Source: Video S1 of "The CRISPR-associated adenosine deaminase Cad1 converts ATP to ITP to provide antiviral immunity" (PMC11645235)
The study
The authors put a type III-A CRISPR-cas locus carrying cad1 on a plasmid (pCRISPR) in Staphylococcus aureus RN4220, and film cells exposed to phage with different spacers and Cas10 or Cad1 variants.

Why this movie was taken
It is the control strain with a non-targeting spacer (Δspc), so the CRISPR system is not directed at the phage. Live cells in a CellASIC ONIX microfluidic plate at 37°C, single panel, phase contrast (grey) plus a GFP channel. The phage, ΦNM1γ6-GFP, expresses GFP early in its lytic cycle, so green reports infected cells. Methods: plain BHI medium for 1 h, phage for 15 min, then BHI again; one image every 2 min. The printed label (BHI in the first and last frames) appears to give the medium being flowed. No clock is visible in those frames; 481 frames at 2 min would be about 16 h, while the methods state 17 h. Scale bar 5 µm. The paper does not name the dark squares.

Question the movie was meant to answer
What happens to individual cells over time, in growth, appearance and GFP signal, when this strain meets the phage?

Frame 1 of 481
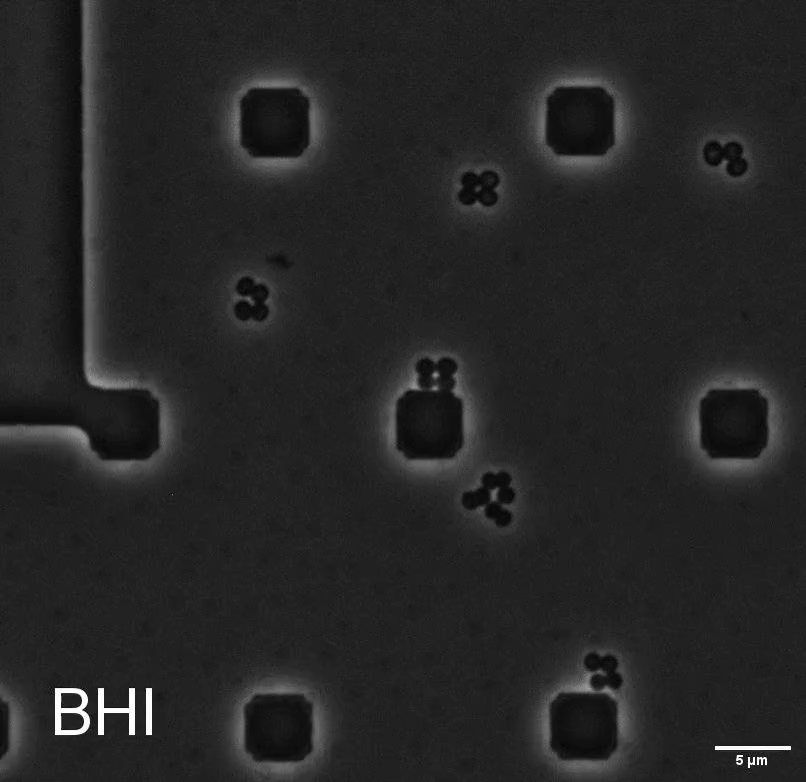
These are *Staphylococcus aureus* cells, each a coccus about 1 µm across with a thick peptidoglycan wall. In this species, successive divisions switch planes and the daughters stay attached for a while, so a cell becomes a tetrad or small cluster. The cells probably carry a type III-A CRISPR plasmid with cad1. In that system, Cas10-Csm uses a guide RNA to recognise phage transcripts, and Cas10 then makes cyclic oligoadenylates. These switch on Cad1, which deaminates ATP to ITP and stops growth. Here the spacer matches nothing in the phage, so Cad1 should stay off. The experiment asks how infection runs without that defence. Staphylococcal phages of this kind typically bind wall teichoic acid, inject DNA, replicate, and burst the host with holin and endolysin. GFP, made early in the lytic cycle, should mark infected cells before any lysis.

For now the cells are uninfected founders in plain BHI. Six small groups, most of about four cells, sit well apart, two of them against the dark squares, which are probably supports of the chamber. Every cell is round and phase-dark, as expected of intact envelopes and dense cytoplasm, and none shows GFP. The tetrads record recent divisions, but a single frame cannot show whether the cells are growing now.

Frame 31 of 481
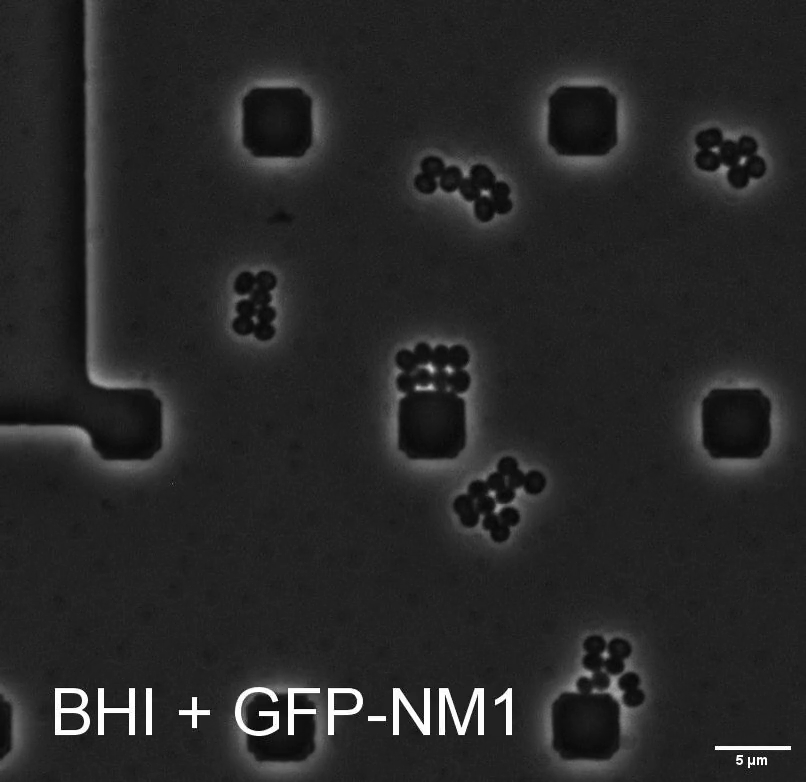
The founders have resumed growth and completed about one round of division in this hour of plain BHI, so the phage now meets active cells. For roughly the first 20 minutes most cells only enlarged, probably recovering from loading. Divisions then came unevenly between groups and siblings, and most four-cell groups now hold about eight. Growth in exponential BHI culture is usually faster, consistent with a lag here.

In *S. aureus*, a septum first divides the cell internally, then hydrolases and turgor help crack its outer rim, so daughters snap apart but may stay hinged. That probably explains how one tetrad opened into a zigzag chain, while the tetrad against the central support became two rows of four.

The label now reads BHI + GFP-NM1, so phage delivery has just begun. No cell shows GFP, as expected before adsorption, early transcription and GFP maturation can produce signal; attached phage would be invisible here.

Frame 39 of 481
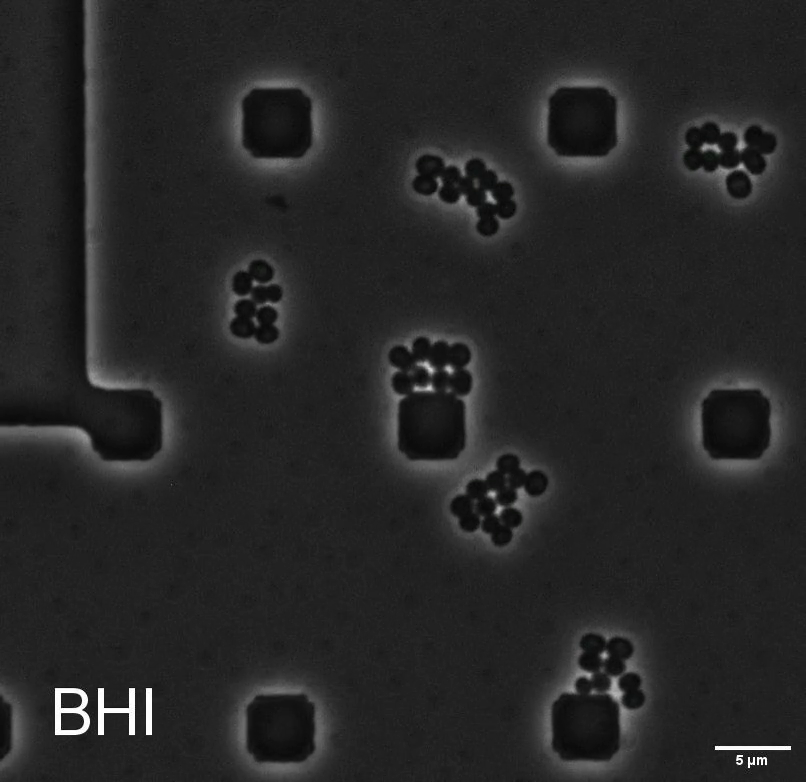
The cells keep growing and dividing through the roughly 16 minutes of phage exposure, and no infection is visible yet. Division is uneven: the zigzag group goes from about eight to twelve cells, and the group at the far upper edge adds three or four, two of them splitting within the first 2-minute step. The groups near the central support and the lowest support mainly enlarge. Daughter separation looks abrupt: in the small group nearest the channel wall, one cell becomes two side by side and pushes its neighbours aside within about 4 minutes, fitting the fast cracking of the outer septal wall described earlier. One large cell in the far group has also swung outward, probably moved by dividing neighbours.

The label is back to BHI, so free phage should now be washing out, leaving mostly phage already attached or injected. No cell shows clear GFP, and none has lysed. Infected cells could still be in the lag for early transcription, translation and GFP maturation, so continued division cannot yet distinguish them from cells that escaped phage.

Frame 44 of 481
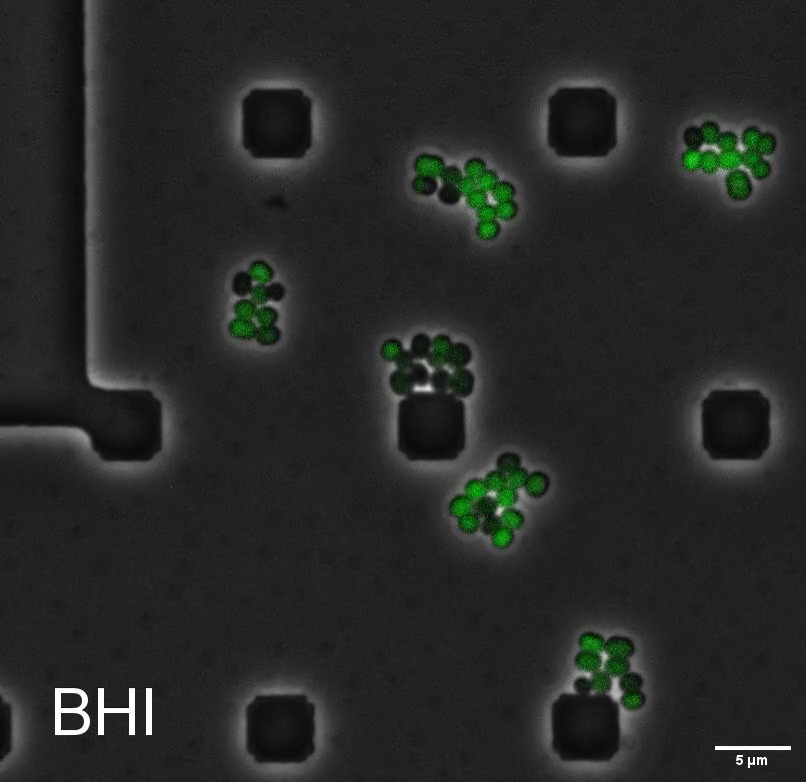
Phage genomes are now being expressed in most cells. GFP first appears faintly in a few cells of the group just below the central support, about 18 minutes after phage delivery began. Within another 4 minutes at least some cells in all six groups show it, and by 26 minutes it is in most cells and still brightening. So the cells that looked unaffected in the last note were largely already infected, in the hidden lag of injection, early transcription and GFP maturation. The near-synchrony fits a single short pulse of phage; it is too early for a burst to have seeded these infections, and no cell has lysed.

Division does not stop at once: as GFP is first appearing, a cell in the far group snaps into two and a daughter emerges beside an outer cell against the central support, probably finishing septa begun before infection.

Attached siblings differ sharply, with dark cells beside bright ones, so each cell is infected separately. Later adsorption, fewer phage genomes or no infection could explain the dark cells. The group against the central support lags, perhaps because fewer phage reached it. GFP fits an undefended cell, but type III systems need phage transcription to sense phage, so it alone does not prove CRISPR is inactive.

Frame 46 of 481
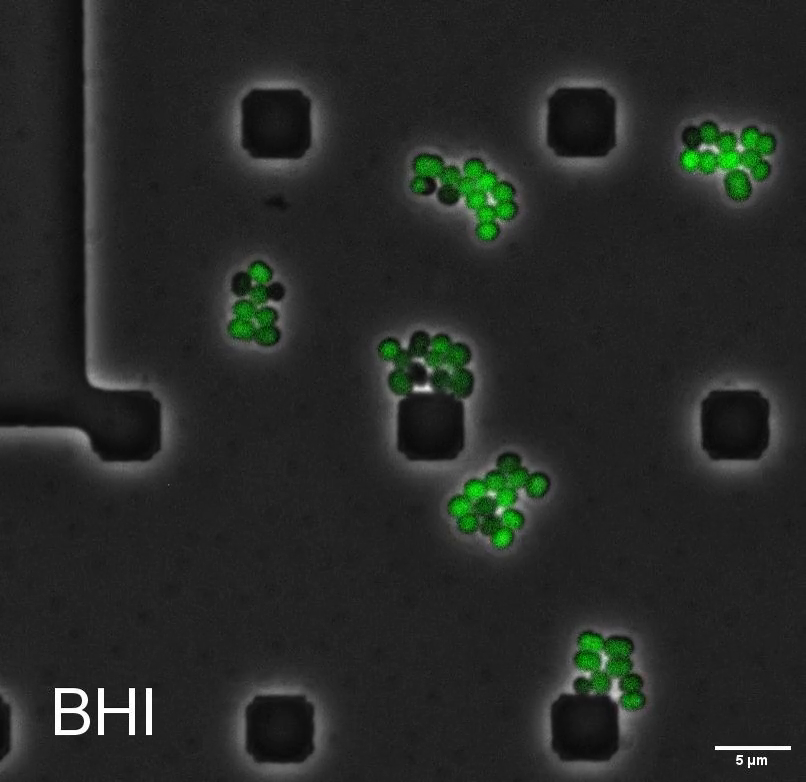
Phage gene expression is still climbing in the infected cells and is now catching up in those that lagged. Over these 4 minutes GFP rises most clearly in the formerly dim cells of the group against the central support and the two darkest cells at the middle of the group below it. Much of the earlier darkness was therefore delay, probably from later adsorption or fewer phage genomes, rather than escape. A few cells still show little or no GFP, including two in the group nearest the channel wall, and could be very late or uninfected.

In the zigzag group, one doublet carries GFP on one side only. If these are sisters, a closed septum is probably confining phage products to one daughter, since GFP would otherwise diffuse across within seconds.

About 30 minutes after phage delivery began, every cell is still intact and no division is evident, although 4 minutes is too short to say that growth has stopped.

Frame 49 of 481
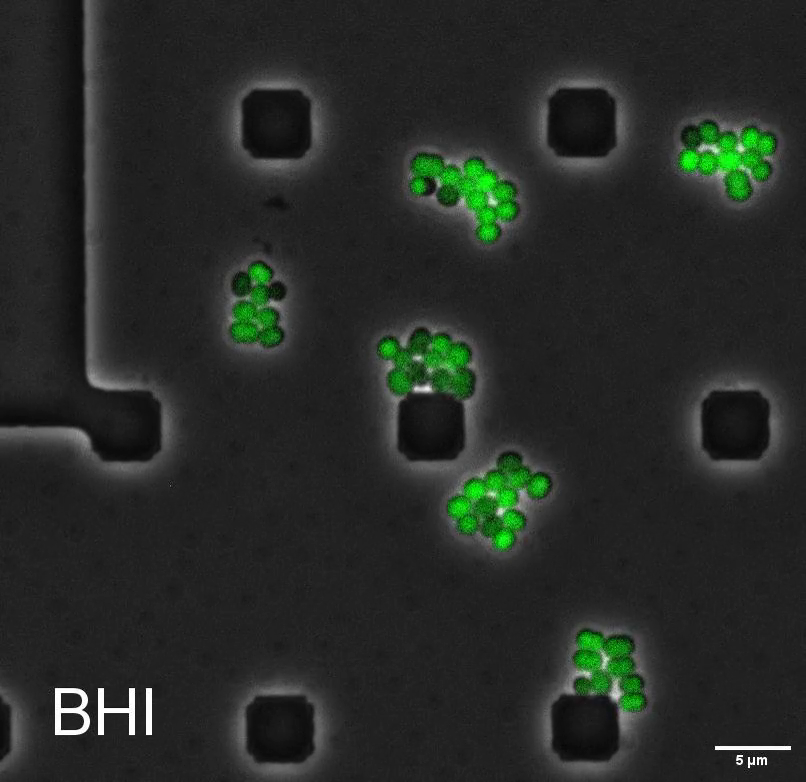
Late infections are now surfacing in almost all the remaining dark cells, while phage gene expression keeps building in the others. Over these 6 minutes GFP rises gradually in the darkest cell of the group against the central support. It becomes faintly detectable in both dark cells of the group nearest the channel wall, so these were probably late rather than uninfected. Stray light from bright neighbours could add a little, but the dark half of the zigzag doublet stays dark right beside its GFP-filled partner. That argues against much spillover and strengthens the case for a closed septum between them; this half may be the one cell still uninfected.

The groups spread very slightly, suggesting that infected cells are still adding some volume, but no daughters separate. About 36 minutes after phage delivery began, every cell remains phase-dark and retains its GFP, so envelopes are intact. Phage replication and assembly are probably under way in the early-infected cells, but neither is visible here.

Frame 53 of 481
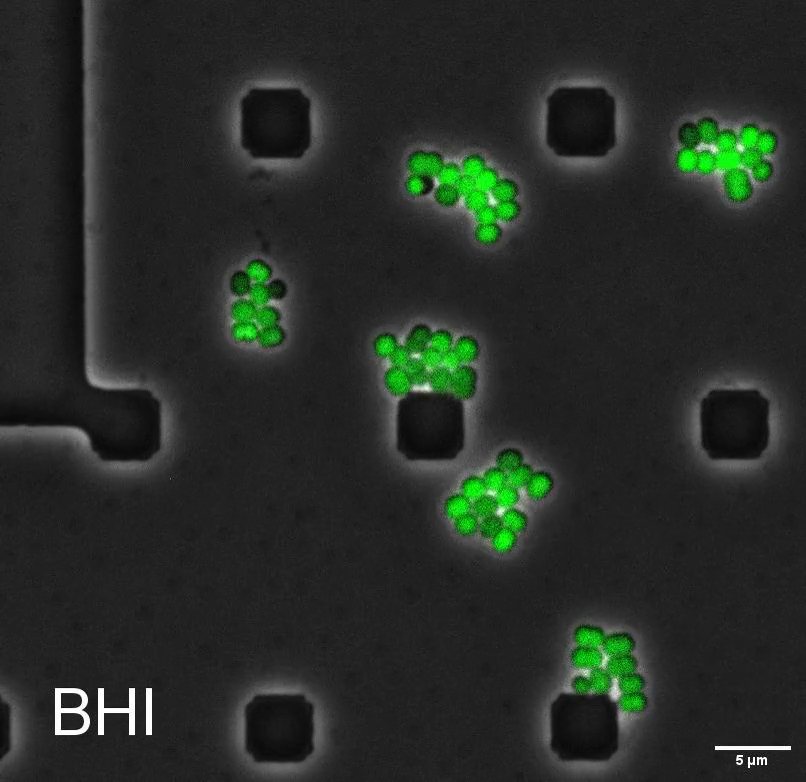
Phage gene expression is still climbing, siblings remain unequal, and one cell may be starting to fail. Over these 8 minutes total GFP rises by about a third. The late cells of the group against the central support gain steadily, while the two dim cells nearest the channel wall and one at the edge of the far group stay much dimmer than their neighbours, supporting late infection there. The dark half of the zigzag doublet still shows no clear GFP, so its probable septum is holding and it remains the best candidate for an uninfected cell.

Infection has not frozen cell separation. One large GFP-filled body against the central support snaps into two within a single 2-minute step, 40 to 42 minutes after phage delivery began. It was probably a pair with a finished septum, whose outer wall only now cracked; this need not mean that a new division began after infection.

In the lowest doublet of the group nearest the channel wall, one cell turns abruptly brighter and paler within the last 2 minutes. That is too sudden for GFP synthesis alone. Its cytoplasm may be losing density as holin and endolysin begin to breach the envelope, which would weaken its phase-dark contrast, but a focus change could look similar. It still holds GFP, so this is not yet a burst, and no cell has disappeared.

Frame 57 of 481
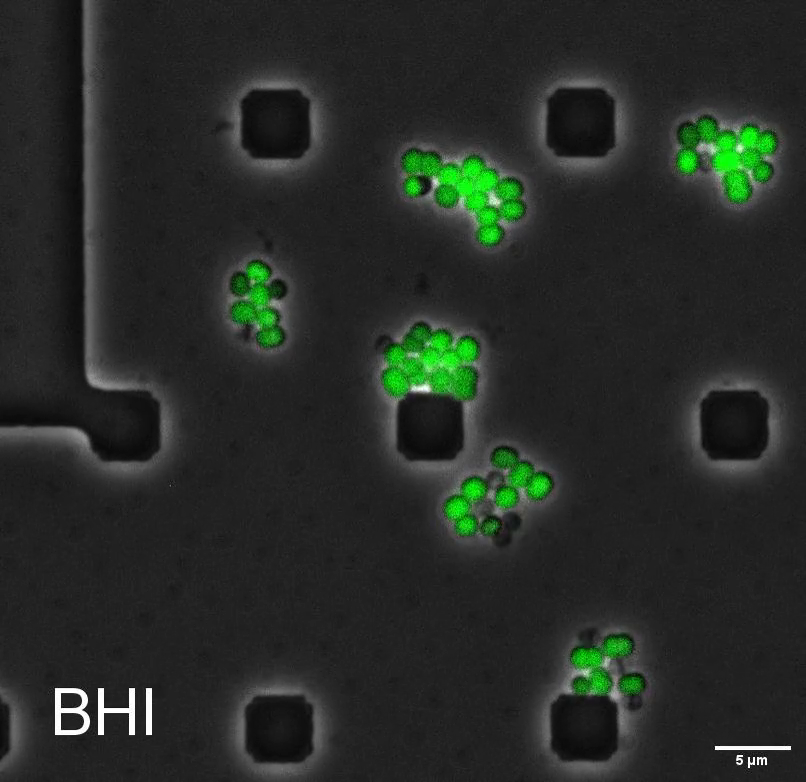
The infection has reached lysis. Beginning about 46 minutes after phage delivery started, roughly ten cells across five of the six groups burst one by one, and only the zigzag group has lost none. The pale cell nearest the channel wall goes first, which supports the earlier reading of a failing envelope rather than a focus change. Each cell loses its GFP and most of its phase-dark density within one 2-minute step, leaving a faint grey ghost, probably wall and residual debris. Such abrupt emptying fits holin opening the membrane to endolysin, which cuts peptidoglycan until turgor expels the cytoplasm.

In the group below the central support, a dim middle cell bursts before bright siblings, and three more follow by the end. GFP level therefore does not set lysis order; holin triggering probably does.

Bursting should release phage, though virions are invisible here and flow may remove many. The dark half of the zigzag doublet remains intact without clear GFP.

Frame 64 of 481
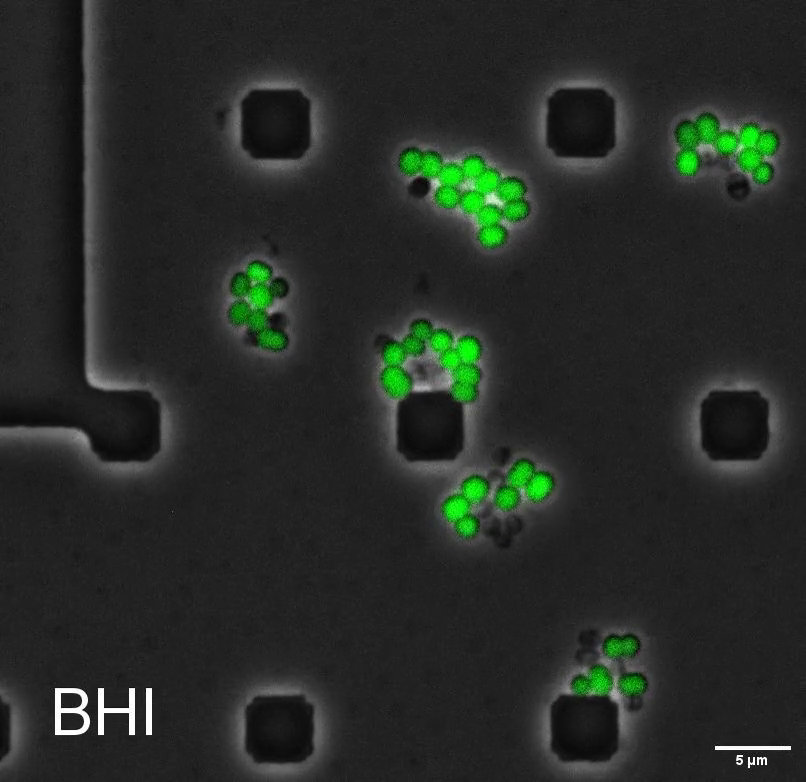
Lysis continues as a stagger of single-cell events. Over these 14 minutes roughly a dozen more cells burst, spread across all six groups, each losing its GFP within about one 2-minute step. In the group against the central support, inner cells go one after another while the outer cells hold, leaving ghosts in the middle. Related neighbours may share infection timing, or endolysin released by one cell may weaken the next; the frames cannot separate these.

The zigzag group loses its first cell, a bright one in its middle, 52 to 54 minutes after phage delivery began; its touching neighbours survive. Its second loss is the GFP-filled half of the doublet, at 62 to 64 minutes. A round, dark body remains. It is probably the uninfected half, preserved by the septum, but a freshly emptied cell in the far group also looks dark, so its survival is unproven.

Surviving cells keep their GFP, and it still rises in dimmer zigzag cells. That fits a later infection stage there, with holin not yet triggered. Some survivors also enlarge, and one in the lowest group becomes clearly two-lobed. Infected cells can therefore still add wall and constrict, although no daughters separate cleanly.

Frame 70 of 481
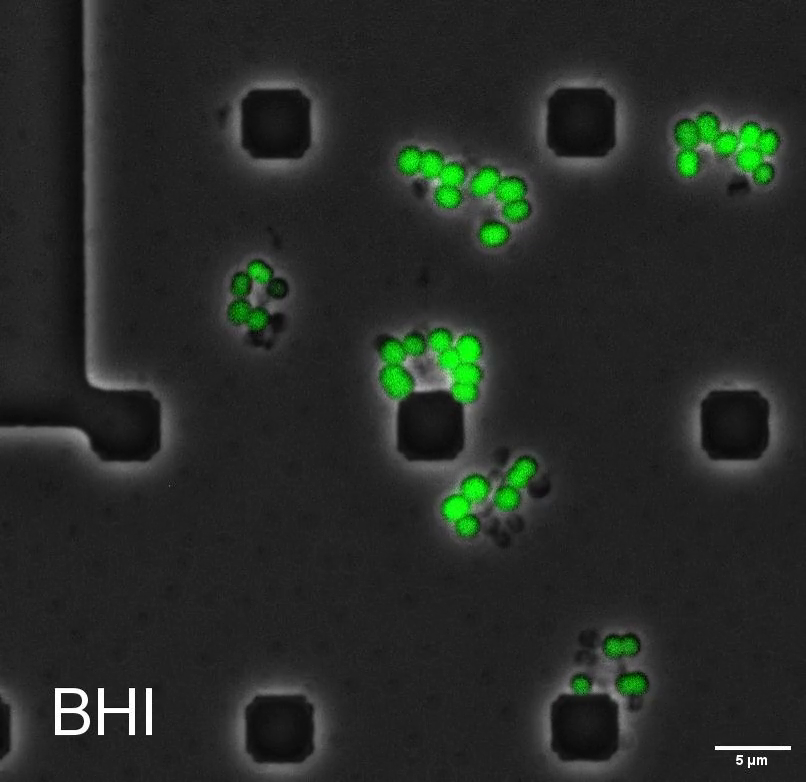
Lysis continues one cell at a time. About eight more cells burst over these 12 minutes, in every group except the far one. The zigzag group now catches up, losing three neighbouring GFP-filled cells within about 4 minutes. Shared infection timing or endolysin from burst neighbours could explain that cluster.

In the group nearest the channel wall, the central cell brightens abruptly and is gone one frame later. This repeats what preceded the first burst, and supports the view that the envelope fails briefly before GFP escapes.

The zigzag group's dark body collapsed to a grey ghost within 4 minutes, so my reading of it as a probable surviving uninfected half does not hold. It may already have been emptied: a cell just burst below the central support also leaves a dark, round body, and the far group's has shrunk. GFP can thus leave before the wall remnant collapses.

The remaining cells, including the dimmest near the wall, still hold GFP 78 minutes after delivery began; none divides.

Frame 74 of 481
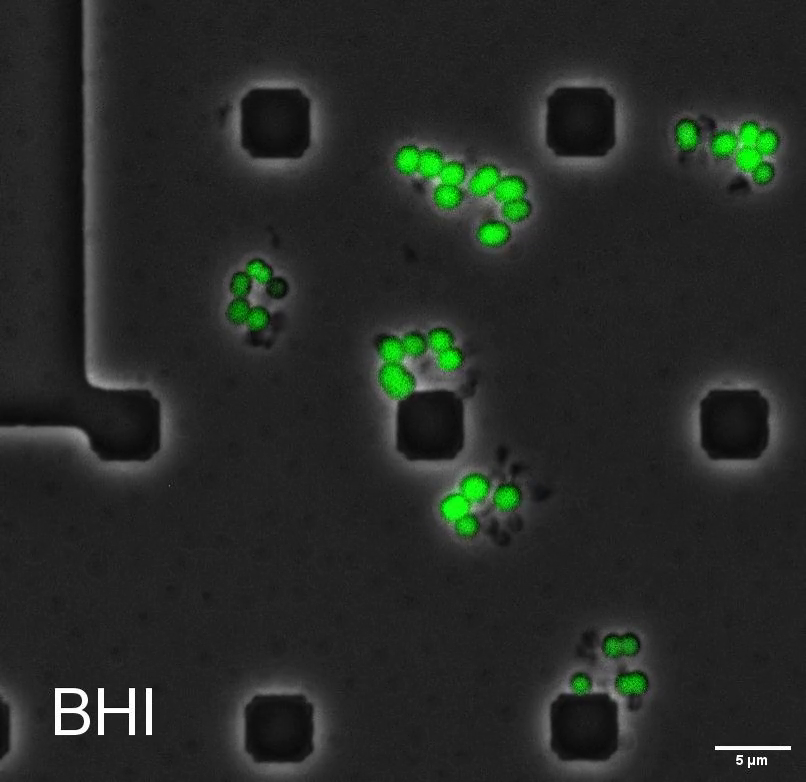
The lytic wave continues, now with a clear case of near-simultaneous lysis. In the group against the central support, three adjoining GFP-filled outer cells all empty within one 2-minute step, 82 to 84 minutes after delivery began. The uppermost of them turns pale and brighter one frame earlier, as other cells have before bursting, so its envelope was probably already failing; the other two look intact until they go. Such close timing fits either a shared infection history or endolysin from the first burst weakening its neighbours' walls from outside. Yet the sibling touching them stays intact, so any spread of lysin is not enough to kill every neighbour.

Elsewhere bursts remain scattered. The far group loses two cells a few minutes apart. Below the central support, the elongated doublet narrows and dims, then empties within 2 minutes, probably as turgor fails and cytoplasm leaks; not every cell brightens before bursting. The dark body beside it collapses to a small ghost, supporting the reading that it was already emptied.

The zigzag, wall-side and lowest groups lose no cells. All survivors, including the dimmest, retain GFP without separating into daughters, so their envelopes are probably still sealed.

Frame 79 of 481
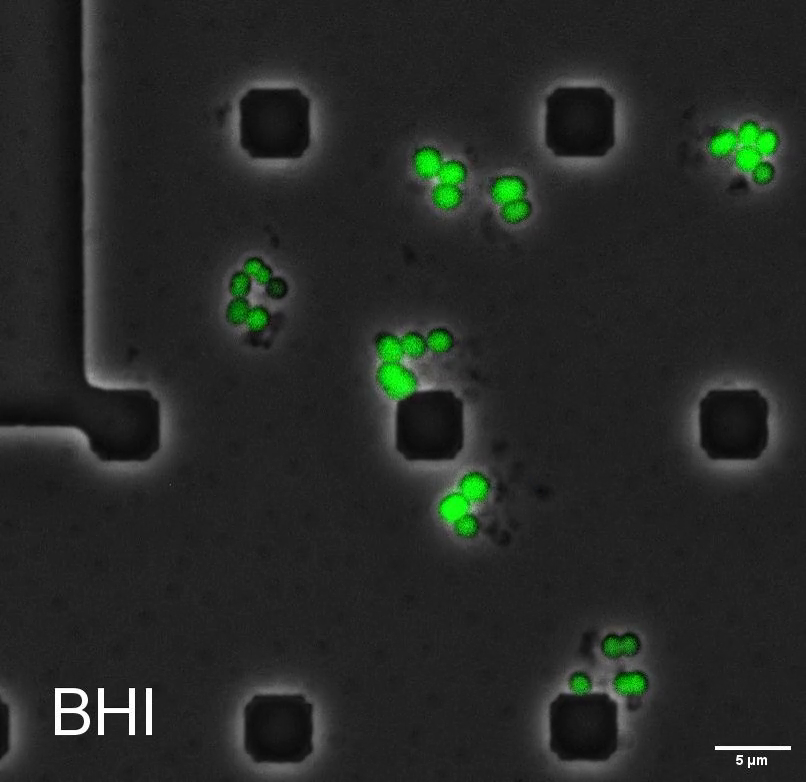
Lysis continues as separate decisions by individual cells: six more infected cells empty in these 10 minutes. In the first 2-minute step, 86 to 88 minutes after delivery began, one cell bursts in each of the zigzag, far and central-support groups. These cells are too far apart to share endolysin locally, so bursts can coincide without contact, which weakens any need for lysin spread to explain the earlier trio. Three steps later two zigzag cells burst together, yet the GFP-filled pair lying between them survives. Each cell's own holin timing, perhaps shared among some siblings, fits this better. A single cell below the central support follows last.

All six lose GFP within one step, leaving faint ghosts. The dimmer wall-side and lowest groups again lose none; their infections may be progressing slowly, although dim cells burst early elsewhere.

The cells that have not burst keep growing. Bright survivors in the zigzag, central-support and below-support groups are now visibly larger than they were an hour after delivery. So infection has blocked completed division more than growth: the hosts still take up nutrients and make wall and GFP, which could feed continued phage production until holin triggers. No cell is recovering by losing its GFP.

